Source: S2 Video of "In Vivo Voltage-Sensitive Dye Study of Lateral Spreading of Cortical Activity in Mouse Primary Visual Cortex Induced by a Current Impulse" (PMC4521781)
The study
The authors apply single current pulses directly inside V1 of urethane-anaesthetised adult C57BL/6 mice, bypassing retina and LGN, and image the population response of the cortical surface to study V1 circuitry.

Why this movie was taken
It shows the response to one stimulus condition in one animal: a single biphasic 50 µA pulse (200 µs per phase) from a glass microelectrode 250 µm below the dura (layer II/III) in V1 of the right hemisphere. The cortex is stained with RH1691, whose fluorescence mainly follows subthreshold membrane potential of superficial neurons. Single panel: greyscale image of the exposed cortex in the cranial window, overlaid with false-colour ΔF/F (bar -0.6 to +0.6%; green to red, increase; cyan to blue, decrease). Only changes above 2.7 SD of noise are coloured. Data from this animal are described as an average of 12 trials, with no-stimulus recordings subtracted. Recorded at 1 ms per frame; delay after stimulation printed below, 0 to 199 ms. Scale bar 1 mm. The stimulation site, area borders and orientation are not labelled.

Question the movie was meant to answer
Where and when does the dye signal change across the exposed cortex after a single pulse in V1, and how does its spatial pattern evolve over time?

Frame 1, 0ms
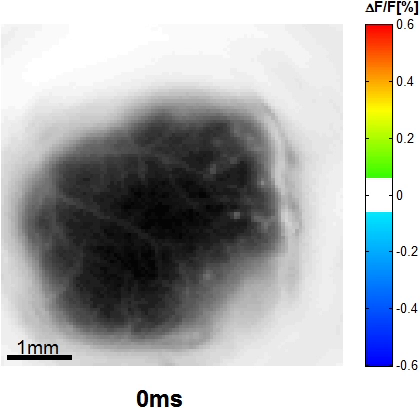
The mouse visual cortex is a layered sheet in which excitatory pyramidal cells and several classes of inhibitory interneuron form dense local circuits. Layer II/III pyramidal cells also send horizontal axons across V1 and projections to neighbouring higher visual areas. Normally, input from the retina reaches V1 through the LGN, but here a 200 µs-per-phase pulse in layer II/III replaces it. From other work, such a pulse mostly excites axons and initial segments near the tip, so it probably recruits excitatory and inhibitory fibres together, some belonging to cells far away. Synapses then decide how far depolarisation travels and how soon inhibition curbs it. RH1691 sits in the membranes and reports the summed, mainly subthreshold potential of superficial dendrites, axons and cell bodies, rather than individual spikes.

At 0 ms the cortex shows no detectable evoked response: nowhere in the roughly 4 mm of exposed tissue, crossed by faint surface vessels, does the signal pass 2.7 SD. This doesn't mean the neurons are silent. Under urethane, ongoing fluctuations continue, but averaging and subtraction of no-stimulus recordings largely remove them. Fibres at the electrode may already be firing, but too few and too briefly to register, and synaptic transmission has yet to develop. This is the baseline for what follows.

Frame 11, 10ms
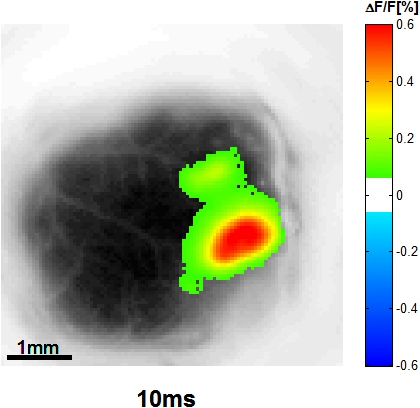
V1 neurons turn the brief pulse into a growing, spreading synaptic depolarisation. RH1691 first detects it at 2 ms in a patch about 0.35 mm wide, probably near the electrode tip. The rise outlasts the 0.4 ms pulse: by 10 ms the core reaches about 0.6% and the depolarised tissue around it spans some 1.5 mm, elongated along one axis. Directly fired axons probably start the response, then recurrent and horizontal excitation enlarges it. The edge advances at roughly 0.1 m/s, plausible for thin unmyelinated axons.

A second population depolarises separately at 7 ms, about 1.1 mm from the main peak. It has its own maximum while the cortex between is still below threshold, and the two zones join only at 9 ms. A third, tiny focus crosses threshold by itself at 9 ms on another side of the core, also about 1.1 mm from the first site, and joins by 10 ms. Separate foci favour longer-range projections, perhaps to higher visual areas, over a uniform wavefront. In similar experiments the response assigned to area LM began about 8 ms after a V1 pulse, on average 1.1 mm away (PMC4751260). Antidromic firing or patchy horizontal input could still contribute. No net decrease appears; any recruited inhibition is still outweighed or masked.

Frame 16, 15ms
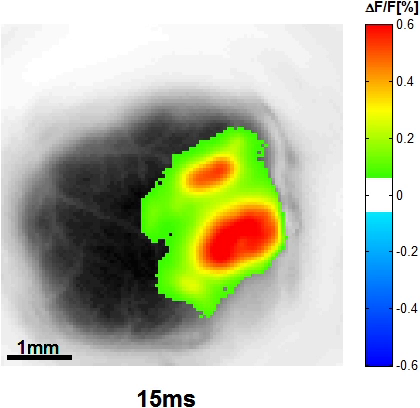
V1 and its connected populations are still building depolarisation, and the distant one now grows fastest: its maximum climbs from about 0.2 to 0.5% in 5 ms. It stays about 1.1 mm from the main peak while the cortex between reaches only about 0.2%. A single wave spreading from the electrode should weaken with distance, so this strengthens the case for focused longer-range input, probably amplified by local recurrent excitation. The main core also widens, but the scale saturates there, hiding any further rise in its peak.

Two weaker zones suggest more targets. A spot crosses threshold at 12 ms, ahead of the front and about 1.4 mm from the main peak, and merges by 13 ms. Another maximum, about 1.1 mm from the main peak on a different side, reaches nearly 0.3%. Either could be a higher visual area or patchy V1 input. Still no net decrease: excitation outweighs any inhibition, though shunting inhibition could act without one.

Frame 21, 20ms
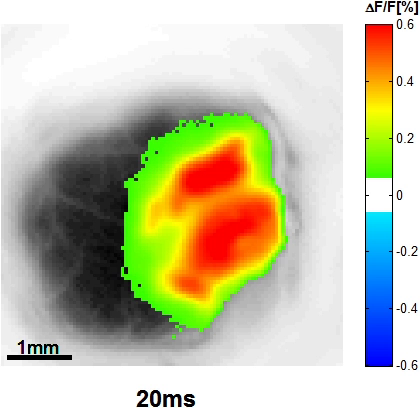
Depolarisation is shifting from the first-responding site to its surroundings and connected populations. That site stopped rising near the 0.6% ceiling at about 11 ms and has since fallen to about 0.5%. The core's saturated area isn't smaller, at about 0.3 mm², but it has become a curved band whose centre lies about 0.15 mm farther from the first site than 5 ms ago. Meanwhile the first distant population climbs from 0.5% to the ceiling, and the opposite maximum nearly doubles to about 0.5%. The spot that crossed threshold at 12 ms becomes a strip of 0.3 to 0.4%, still separated from the core by weaker cortex.

The first-responding circuit is probably being curbed first because its inhibitory cells were recruited earliest, though synaptic depression or fading excitation would look the same. Growth at the targets so long after the pulse suggests local recurrent amplification.

Cortex between the core and first distant population also fills in, to about 0.45%, so lateral excitation now blurs the focal pattern. The outer edge still advances, at roughly 0.06 to 0.1 m/s. No net decrease below baseline appears.

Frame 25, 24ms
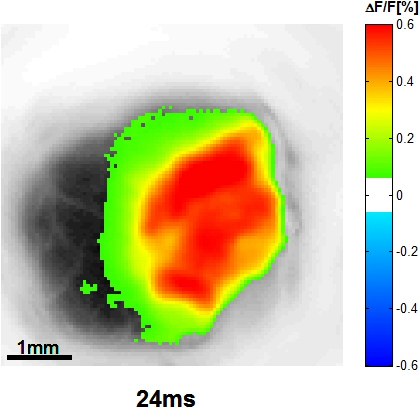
The populations around the stimulated core now carry the strongest depolarisation, and their separate responses are fusing into one active territory. The core keeps repolarising: only a small patch stays near the ceiling, and its weakened flank slips to about 0.4%. Meanwhile the first distant population's saturated zone enlarges, the opposite maximum reaches about 0.6%, and the strip climbs to about 0.5%. Because neighbours rise as the core falls, the decline is local, consistent with early inhibition or synaptic depression there. The cortex between strip and opposite maximum, about 0.2% earlier, reaches roughly 0.4%, probably through horizontal axons and recurrent excitation from both sides.

The weak outer front advances 0.3 to 0.5 mm across unrecruited cortex, at about 0.08 to 0.14 m/s, but hardly moves on the opposite side, where the response already reaches the window margin. A tiny island about 2 mm from the core persists from 21 ms ahead of this front. It may mark another target, but sits too near threshold to be sure. No net decrease appears.

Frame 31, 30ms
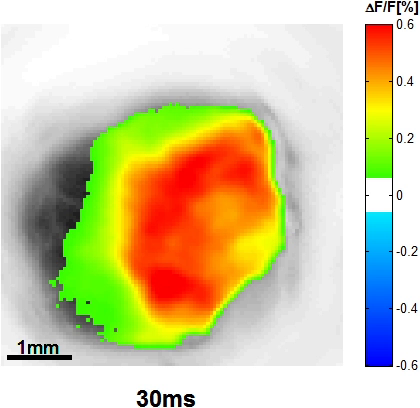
V1's excited territory is now repolarising from the inside outward while its border still gains depolarisation. The core loses its last patch near the ceiling, and its weak flank, including the first-responding site, falls to about 0.3 to 0.35%. The decline also reaches the first distant population. Its saturated zone peaks at about 26 ms, then shrinks and splits, and the centre of what remains lies about 0.45 mm farther out, toward the strip, than at 24 ms. The opposite maximum likewise shifts outward by about 0.3 mm. Peak excitation is therefore migrating into later-recruited cortex rather than only fading in place.

This follows the order of recruitment, as expected if each site's own inhibition, synaptic depression or waning recurrent drive catches up with it. In another recording from this study, cortex near the stimulated site is more depolarised by now under gabazine, so GABA-A inhibition probably does part of this.

The gap between strip and opposite maximum reaches about 0.5%, probably through convergent horizontal excitation. The weak front advances 0.2 to 0.7 mm, at roughly 0.04 to 0.11 m/s, fastest alongside the opposite maximum. The small island joins it at 25 ms, so it was probably real early depolarisation, though a separate target remains unproven. No net decrease appears.

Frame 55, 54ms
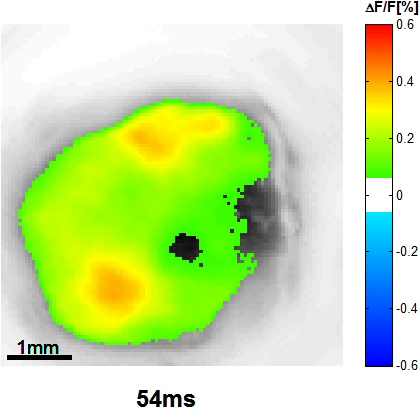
The visual cortex now carries a travelling zone of excitation: cells ahead of it depolarise while those behind return to rest. The weak front crosses the last unrecruited tissue at roughly 0.08 m/s and fills the far window margin by about 42 ms. The strongest depolarisation follows more slowly, on both sides: the first distant population's maximum and the opposite one each shift about 0.8 mm outward (near 0.035 m/s). The tissue they reach genuinely rises, from about 0.1 to 0.2% at 30 ms to nearly 0.5% at 42 to 48 ms, before easing to just under 0.4%. Even the far late-recruited cortex reaches 0.2 to 0.3%. This is probably horizontal excitation relayed by local recurrence, each site then being curbed in turn.

The core drops to about 0.1% or less. Beyond it, the early-weakened flank falls below threshold from about 46 to 52 ms. A separate patch about 0.9 mm from the first-responding site, toward the opposite maximum, follows at 53 ms and is 0.45 mm wide by 54 ms, although it had peaked above 0.5%, so recovery is patchy. Lingering GABAergic inhibition probably contributes, though depressed synapses or fading drive would suffice. Below threshold here means indistinguishable from baseline; no net decrease appears yet.

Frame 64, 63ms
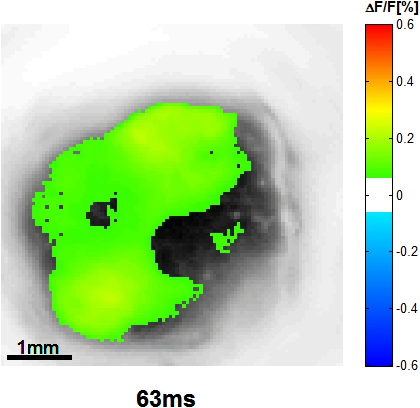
The visual cortex is now repolarising almost everywhere at once, so the outward relay of excitation has largely stopped. Both remaining maxima fall from just under 0.4 to about 0.21% in 9 ms while staying nearly in place, and the late-recruited tissue between them drops from about 0.2 to 0.1% or less. No new tissue gains depolarisation to replace the loss.

Recovery is most complete around the stimulated region, but uneven within it. The quiet patch beside the core grows from 0.45 mm, opens to the window margin by 58 ms and is about 0.9 mm across by 62 ms. It then meets the early-weakened flank, cutting off an island about 0.5 mm wide that includes or adjoins the first-responding site. Cells near the electrode are thus still weakly depolarised while their neighbours have recovered. A second quiet spot opens at 62 ms in the late-recruited cortex and widens to about 0.4 mm, well away from the first, so it isn't simply the first patch's edge advancing.

Such a broad decline probably means recurrent drive is failing across the network. Halving in about 10 ms could be passive membrane decay, inhibition or both. Only a fall below baseline would point to active suppression or loss of ongoing input, and none appears yet.

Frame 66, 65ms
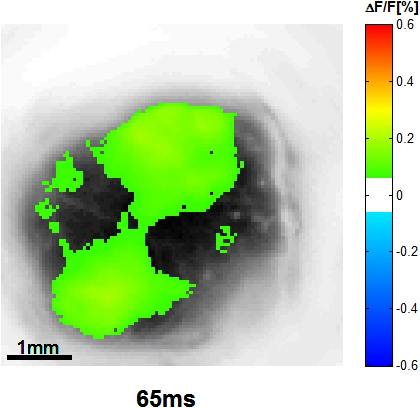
The last-recruited cortex is falling back to baseline, leaving depolarisation in two populations joined by a bridge only about 0.15 to 0.2 mm wide. In 2 ms its quiet spot grows from about 0.4 to over 1 mm and opens to the window margin, where a few fragments remain above threshold.

This probably isn't a wave of inhibition. The tissue was already a shallow plateau near 0.1% or less, and it drops out at scattered points along the margin as well as at the spot's edge. A small, widespread loss of drive would carry it below threshold almost together, so the edge outpaces the earlier excitation front without anything travelling. The quiet zone around the core barely enlarges.

Both maxima ease from about 0.22 to just under 0.2% in place. Recovery thus no longer follows recruitment order: weakly driven late tissue quiets first, while stronger sites persist, perhaps through recurrent excitation or simply a higher starting level. No net decrease appears.

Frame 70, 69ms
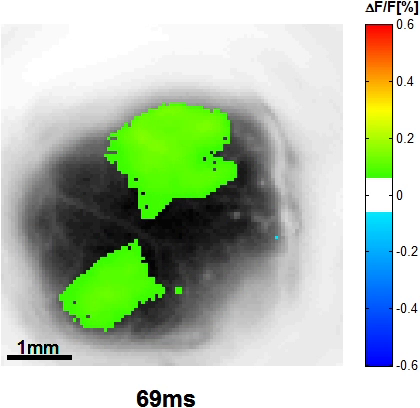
The two remaining active populations are now repolarising as separate islands, with no detectable depolarisation joining them. Their bridge falls below threshold at 66 ms, and the gap widens to about 0.35 mm by 69 ms. Subthreshold coupling may persist, but no excitation visibly crosses. The late-recruited margin is quiet by 67 ms, and the last island beside the stimulated region by 68 ms.

Both maxima drop in place from just under 0.2% to roughly 0.12 to 0.14%. This steady decline weakens my suggestion that recurrent excitation was sustaining them: they probably outlast their neighbours mainly because they started higher. The smaller population loses tissue around much of its edge, while a notch cuts into the larger one between two of its weak peaks, as expected when an uneven depolarisation sinks through a fixed threshold. Passive decay, inhibition or lost drive would all fit.

One pixel at the far window margin crosses the negative threshold at 69 ms. Alone and so brief, it could be noise and doesn't establish a net decrease.

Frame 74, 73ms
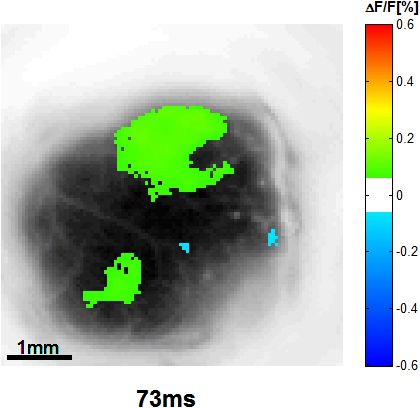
V1 and its connected cortex continue to repolarise, and small sites now cross below baseline. The negative spot at the window margin persists and grows from one pixel to about 0.15 by 0.25 mm, so my suggestion of brief single-pixel noise now looks less likely. A second appears at 72 ms, about 1.4 mm away, and reaches about 0.15 mm. It lies where the isolated quiet patch opened at 53 to 54 ms, and the marginal spot lies in the early-weakened flank. Both early troughs thus form where depolarisation ended early, as if each site follows its own excitation-suppression sequence, and their separate onsets argue against one spreading front. Net hyperpolarisation is the likely reading, through slow GABAergic inhibition, afterhyperpolarisation or loss of ongoing recurrent input. Both sites only just pass about -0.06%, and pulsation or edge effects could affect the marginal one.

The smaller population loses roughly two-thirds of its suprathreshold area and sinks to about 0.08%, while the larger loses over a quarter, easing to about 0.1% as its notch deepens. Their gap reaches about 0.9 mm. Neither shows renewed growth, so residual depolarisation and the first hyperpolarisation coexist in different tissue.

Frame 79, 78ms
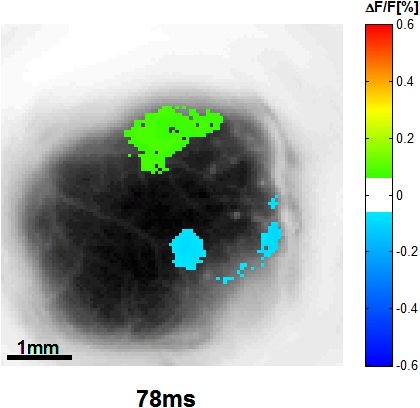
Cortical tissue is now being carried below its usual level of activity around a fixed focus, while the last depolarisation drains away. The negative spot between the two populations grows every millisecond, from about 0.15 to 0.55-0.6 mm, staying compact and nearly centred. This makes noise unlikely and suggests a local trough deepening through threshold rather than a travelling wave, though it reaches only about -0.07 to -0.08%. Because no-stimulus activity was subtracted, it could reflect slow GABA-B inhibition or afterhyperpolarisation, but equally a pause in the ongoing synaptic input of the urethane state.

The marginal site also enlarges, to about 0.3 by 0.5 mm, with scattered fragments along some 1.6 mm of window edge. That edge-following shape keeps movement or edge effects plausible there.

The smaller population shrinks to a few pixels by 77 ms and is gone by 78 ms. The larger loses over half its area, sheds the arm below its notch and fades without rebound, consistent with waning drive, inhibition or both.

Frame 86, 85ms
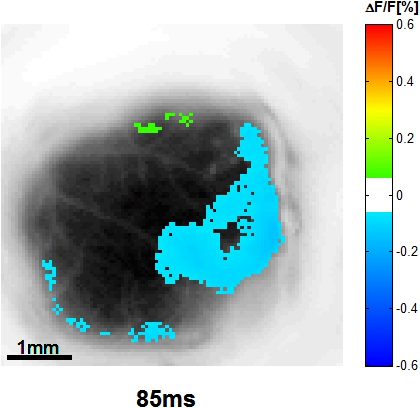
The visual cortex is moving from isolated troughs to one broad territory below its usual activity. The fixed focus and the marginal site join at 81 ms, through fragments that had already appeared between them. A further patch appears the same millisecond on the side nearer the first distant population and is absorbed by 83 ms. By 85 ms the territory spans about 2 by 2.6 mm around a hole of roughly 0.3 to 0.4 mm, close to the first-responding site, where the last island near the electrode lingered. The stimulated spot thus undershoots after its surroundings. Separate onsets and coalescence suggest distributed deepening rather than a wave from one source. This fits a network-wide pause in recurrent input, slow GABA-B inhibition, or both.

The marginal site deepens most, to about -0.13%, and this inward-filling continuity makes a pure edge effect less likely there than I suggested. New fragments hugging other window edges, however, could still be motion or edge effects. Blood-related signals usually develop later.

The last depolarised population hollows from its inner side and survives only as small marginal fragments. It shows no rebound and remains well separated from the negative territory.

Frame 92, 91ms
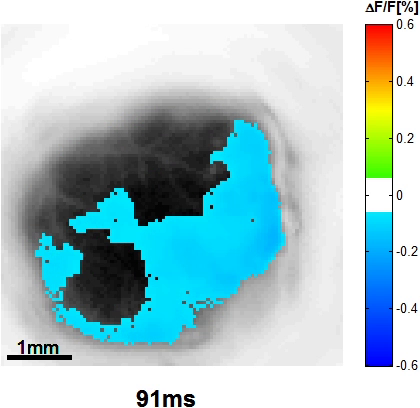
The visual cortex has lost its last detectable depolarisation (gone by 87 ms), and the fall below its usual activity now spans most of the window, nearly 4 mm. The hole near the first-responding site fills almost completely by 88 ms, and the marginal site deepens to about -0.17%. A new island appears at 88 ms, about 0.7 mm ahead of the main territory, and fuses with it by 91 ms. The marginal fragments broaden inward and join it around 89 to 90 ms, so motion or edge effects alone now explain them less well than I suggested.

Cortex about 0.4 mm wide drops out within a millisecond or two, faster than the excitation front spread. This probably reflects shallow, widespread decline crossing threshold, not a travelling inhibitory wave. A shared pause in recurrent input fits well, with slow GABA-B inhibition possible.

A roughly 1.2 mm pocket where the smaller population lingered, and the cortex that held the larger one, remain near baseline. Sites that repolarised last are thus probably the last to undershoot.

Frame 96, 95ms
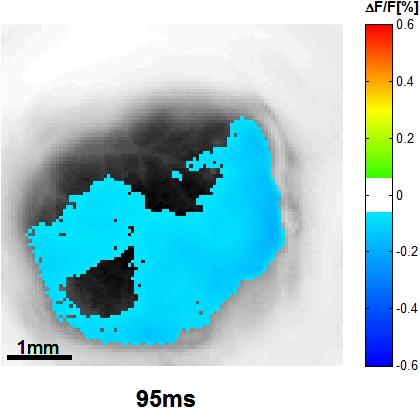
The visual cortex is still extending its fall below usual activity into tissue that had stayed near baseline, while the deepest site, at the window margin, changes little, from about -0.17% to slightly beyond. The decline there may be nearing a plateau as later tissue catches up, as expected if each site follows a similar time course with its own delay.

The separate marginal strip fuses with the main territory's arm by 92 ms, and a narrow cleft between arm and main body then closes from both flanks by 94 to 95 ms. The pocket shrinks from about 1.3 to 1 mm, retreating 0.3 to 0.5 mm on the side of this newly joined cortex but barely elsewhere. Such uneven closure, plus a tiny island emerging at 94 ms in cortex that held part of the larger population, again suggests uneven deepening rather than one advancing inhibitory front. Reduced recurrent input or slow GABA-B inhibition would fit. Tissue near baseline may retain some excitation that offsets this suppression.

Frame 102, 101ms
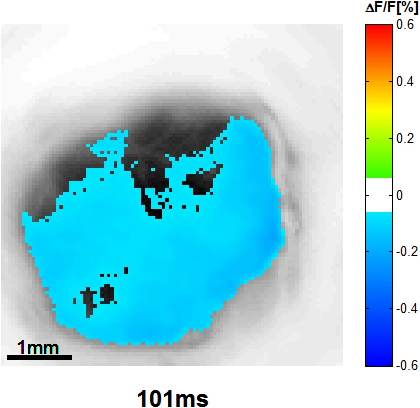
The last cortex near baseline is now joining the fall below usual activity, so nearly all the network shares it about 100 ms after the pulse. The pocket where the smaller population lingered shrinks steadily from about 1 mm to 0.6 mm, then breaks at 101 ms into two remnants of 0.2 to 0.45 mm. This fits a shallow trough sinking through threshold.

A separate island appears at 96 ms about 0.4 mm ahead of the main territory, lengthens into a strip and fuses with it by 100 ms. The cortex that held the larger population likewise fragments, leaving an isolated pocket of about 0.4 mm. Distributed deepening thus remains likelier than an inhibitory wave.

The deepest marginal site deepens only slightly more, to about -0.19%, while tissue along other edges falls faster, to nearly -0.15%. GABA-B potentials in other cortex have time constants of about 150 to 200 ms (cited in PMC10135083), slow enough for this timing, but a shared pause in recurrent input would fit too.

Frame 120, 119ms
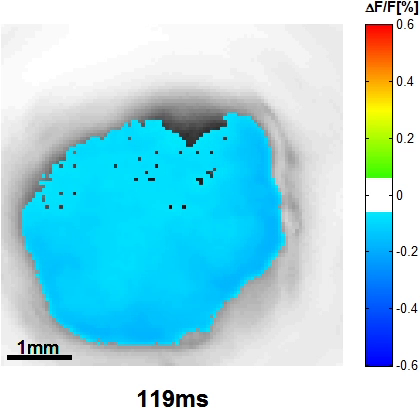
The fall below usual activity has become nearly network-wide, and only part of the last-active cortex is spared. Where the smaller population lingered, the remnants close by about 107 ms. Pockets in the cortex that held part of the larger one break up in place; one briefly re-expands around 113 ms, as expected for tissue hovering at threshold. The late-recruited margin fills mostly by 110 to 116 ms. By 119 ms a marginal wedge of about 1 by 0.4 mm stays undetected. It lies inside the larger population and includes about half of the tissue still depolarised at 80 ms or later, so residual excitation there may offset the suppression. Isolated single points also stay undetected, but they keep fixed, regular positions, suggesting an imaging-sensor pattern rather than spared neurons.

The deepest margin has begun to ease, from about -0.19 to -0.17%, while tissue along two other edges deepens to about -0.15 to -0.17% and the middle stays near -0.1%. Neurons there may still be losing recurrent drive or gaining slow GABA-B inhibition. This rim-like pattern, however, makes a partial motion or edge contribution harder to dismiss than I suggested. No rebound depolarisation appears.

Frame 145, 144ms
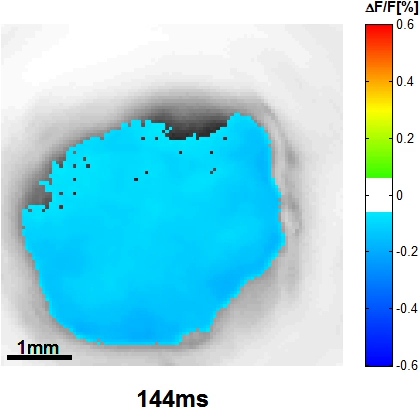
V1 and its neighbouring cortex hold a nearly steady state below their usual activity, reaching its deepest average level at about 140 to 145 ms. The early phase of spreading and coalescence is over. Averaged over lastingly suppressed tissue the signal goes from about -0.11 to -0.12%, with a brief, slight easing near 125 ms when small openings reappear in the cortex that held part of the larger population and then close. The undetected wedge remains.

The margin that undershot first and most is slowly easing, to about -0.16%, while the edge beyond the opposite maximum becomes the deepest, at about -0.18%. So the plateau of the average hides sites moving in opposite directions, as expected if each follows its own delayed sequence.

A brief hyperpolarising push would normally fade over tens of milliseconds, so something probably keeps holding these neurons down. Slow GABA-B potassium currents would suit this duration. So would continued loss of recurrent excitation, as in a cortical down state, and the two could act together. This summed signal cannot separate them.

The deeper rim persists, so motion or edge effects may still contribute, and an early blood-related component cannot be excluded. Neither rebound depolarisation nor network-wide recovery appears.

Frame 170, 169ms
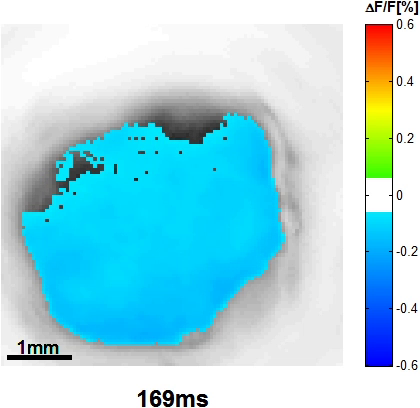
V1 and its neighbours remain held below their usual activity, but the hold is slightly loosening. In the two places that undershot first, the margin eases from about -0.16 to -0.14% and the fixed focus from about -0.115 to -0.10%. The average over lastingly suppressed tissue eases from about -0.12 to -0.113%, while the edge beyond the opposite maximum stays near -0.18%. Uneven easing, earliest where suppression began, is hard to attribute to a uniform drift and suggests that recovery may follow the local order of suppression.

At one margin of the late-recruited, weakly driven cortex, undetected tissue grows from scattered pixels to a notch about 0.3 mm deep by 161 ms, then to an irregular opening about 0.5 mm wide by 169 ms. Its outline shifts, with part of the notch refilling by 165 ms, so these neurons hover at threshold. Their trough was shallow, so a rise of only one or two hundredths of a percent could explain it. The older wedge barely changes, and no depolarisation appears.

Such slow easing suits decaying GABA-B inhibition or gradually returning synaptic input. The deeper rim still permits some motion or blood-related contribution.

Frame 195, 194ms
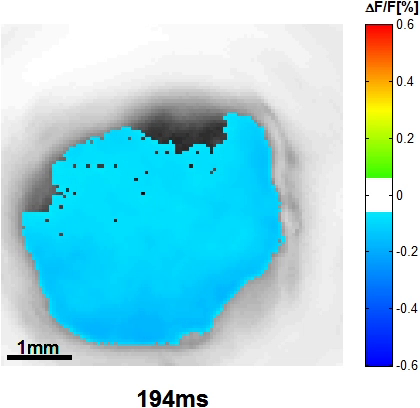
V1 and its neighbours are still held below their usual activity at 194 ms, but the sites suppressed first keep easing slowly: the early margin from about -0.145 to -0.13%, the fixed focus from about -0.10 to -0.09%. The edge beyond the opposite maximum stays near -0.175%, so recovery, if that is what this is, remains local and partial.

The opening in the late-recruited margin is a poorer guide. It largely refills by 177 ms, reappears as a smaller slit at 182 ms and is closed again by 186 ms, leaving an undetected strip at the margin. This tissue is shallow enough that noise or small fluctuations in synaptic input could tip it either way. The older wedge fluctuates too, ending about 0.2 mm wider and slightly deeper than at 169 ms, too little on its own to establish recovery.

The suppression has thus outlasted the detectable depolarisation by over 100 ms. Slow GABA-B inhibition and withdrawn recurrent excitation remain the likeliest supports, with motion or blood-related signals possible contributors. No rebound appears.

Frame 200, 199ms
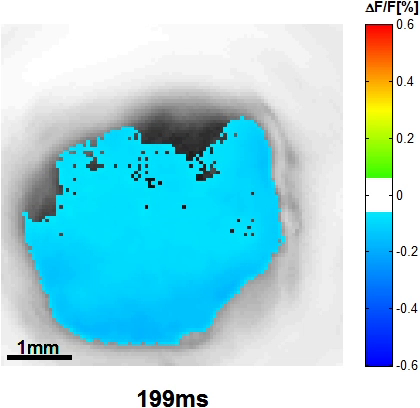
V1 and its neighbours are still held below their usual activity when the recording ends, but the trough is becoming shallower over much of the window. In five milliseconds the average over lastingly suppressed tissue eases from about -0.108 to -0.10%, and the early margin from about -0.13 to -0.11%. In the weakly suppressed cortex beside the wedge, an opening of about 0.2 mm appears at 197 ms, and more follow through 199 ms, including a ragged one about 0.3 mm wide at the wedge's tip. A loose cluster of pixels also drops out near another margin.

This continues the slow easing since about 145 ms: by the last 10 ms or so, over half of the steadily suppressed tissue has become shallower by more than 0.01% and almost none deeper. Slow GABA-B inhibition may be decaying, or recurrent input beginning to return. The edge beyond the opposite maximum stays near -0.17%, so recovery is uneven and far from complete, and the individual openings could still refill. No rebound appears.

One brief pulse has thus produced roughly 85 ms of spreading depolarisation, then more than 100 ms of near-global suppression. The movie doesn't separate active inhibition from lost excitation, or exclude some motion or blood-related signal.

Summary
A single pulse in mouse V1 recruits axons near the electrode, and synapses turn this into a network response lasting far longer than the pulse. RH1691 reports superficial neurons depolarising in one patch at 2 ms, in a separate population about 1.1 mm away at 7 ms, and in a third focus at 9 ms. By 15 to 24 ms these and a further zone strengthen and fuse, probably through longer-range projections, horizontal axons and recurrent excitation. The first-responding site stops rising at about 11 ms while its surroundings still rise. Weak depolarisation fills the far window margin by about 42 ms, at roughly 0.1 m/s or less, and two maxima migrate about 0.8 mm outward between 30 and 54 ms. Excitation then fails broadly: two islands separate at 66 ms, and the last depolarisation is gone by 87 ms. From 69 to 73 ms small troughs appear, then coalesce across most of the window by about 101 ms. Suppression averages about -0.1% and is deepest at about 145 ms, then eases slowly and unevenly to 199 ms. Slow GABA-B inhibition, lost recurrent input or both could hold this state, and motion or blood-related signals may contribute.

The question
The movie answers this clearly for the spatiotemporal pattern in this animal. Depolarisation starts focally (2 ms), gains separate distant maxima (7 to 15 ms), fuses, and leaves a weakened core inside stronger cortex (20 to 30 ms). Its maxima move outward, it drains into two islands (66 to 73 ms), and a decrease overlaps its end (69 to 87 ms), becoming nearly window-wide (101 to 199 ms).

It answers only partly what this means for V1 circuitry. Unlabelled area borders and electrode prevent assigning populations to V1 or higher areas, the scale saturates at 0.6%, and the signal cannot separate inhibition from lost excitation. The study's gabazine movie helps: without the drug the stimulated site is back near baseline by 139 ms, but under gabazine it is still at about 0.35%, so GABA-A inhibition probably helps end the excitation. The long trough may not be a fixed consequence of the pulse: another 50 µA recording from the study stays above baseline on average to 139 ms. Full recovery lies beyond 199 ms.

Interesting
1. The population 1.1 mm away depolarises before the cortex between crosses threshold (7 to 9 ms). This suggests a focused projection, probably to a higher visual area, or antidromic firing. In similar experiments the response assigned to area LM began at about 8 ms, on average 1.1 mm from the electrode (PMC4751260). Separate onset: high confidence; projection: moderate. Test with retinotopic mapping, and local glutamate-receptor block at the target.

2. Cortex recruited at 30 to 35 ms peaks at only about 0.2 to 0.35%, yet later falls about as far (roughly -0.1%) as the earliest, strongly driven cortex. Across the window, peak depolarisation hardly predicts trough depth, favouring network withdrawal or widespread inhibition over purely intrinsic afterhyperpolarisation. Low to moderate confidence, because the trough also deepens toward the window edge, as motion or blood signals might, and the 0.6% ceiling hides the highest peaks. Test with whole-cell conductance recordings, GABA-B block and simultaneous reflectance imaging.

3. Sites that stop being depolarised early undershoot early, and those that stop late undershoot late; a wedge that held much of the last depolarisation never detectably undershoots. The first-suppressed sites also tend to ease first after about 145 ms. The cortex nearest the electrode is a local exception, staying depolarised longer and undershooting later than its surroundings. Each site may follow its own excitation-suppression sequence. Order: fairly sure; mechanism: low confidence. Test by moving the electrode to see whether the sequence follows it, and by silencing interneurons optogenetically.

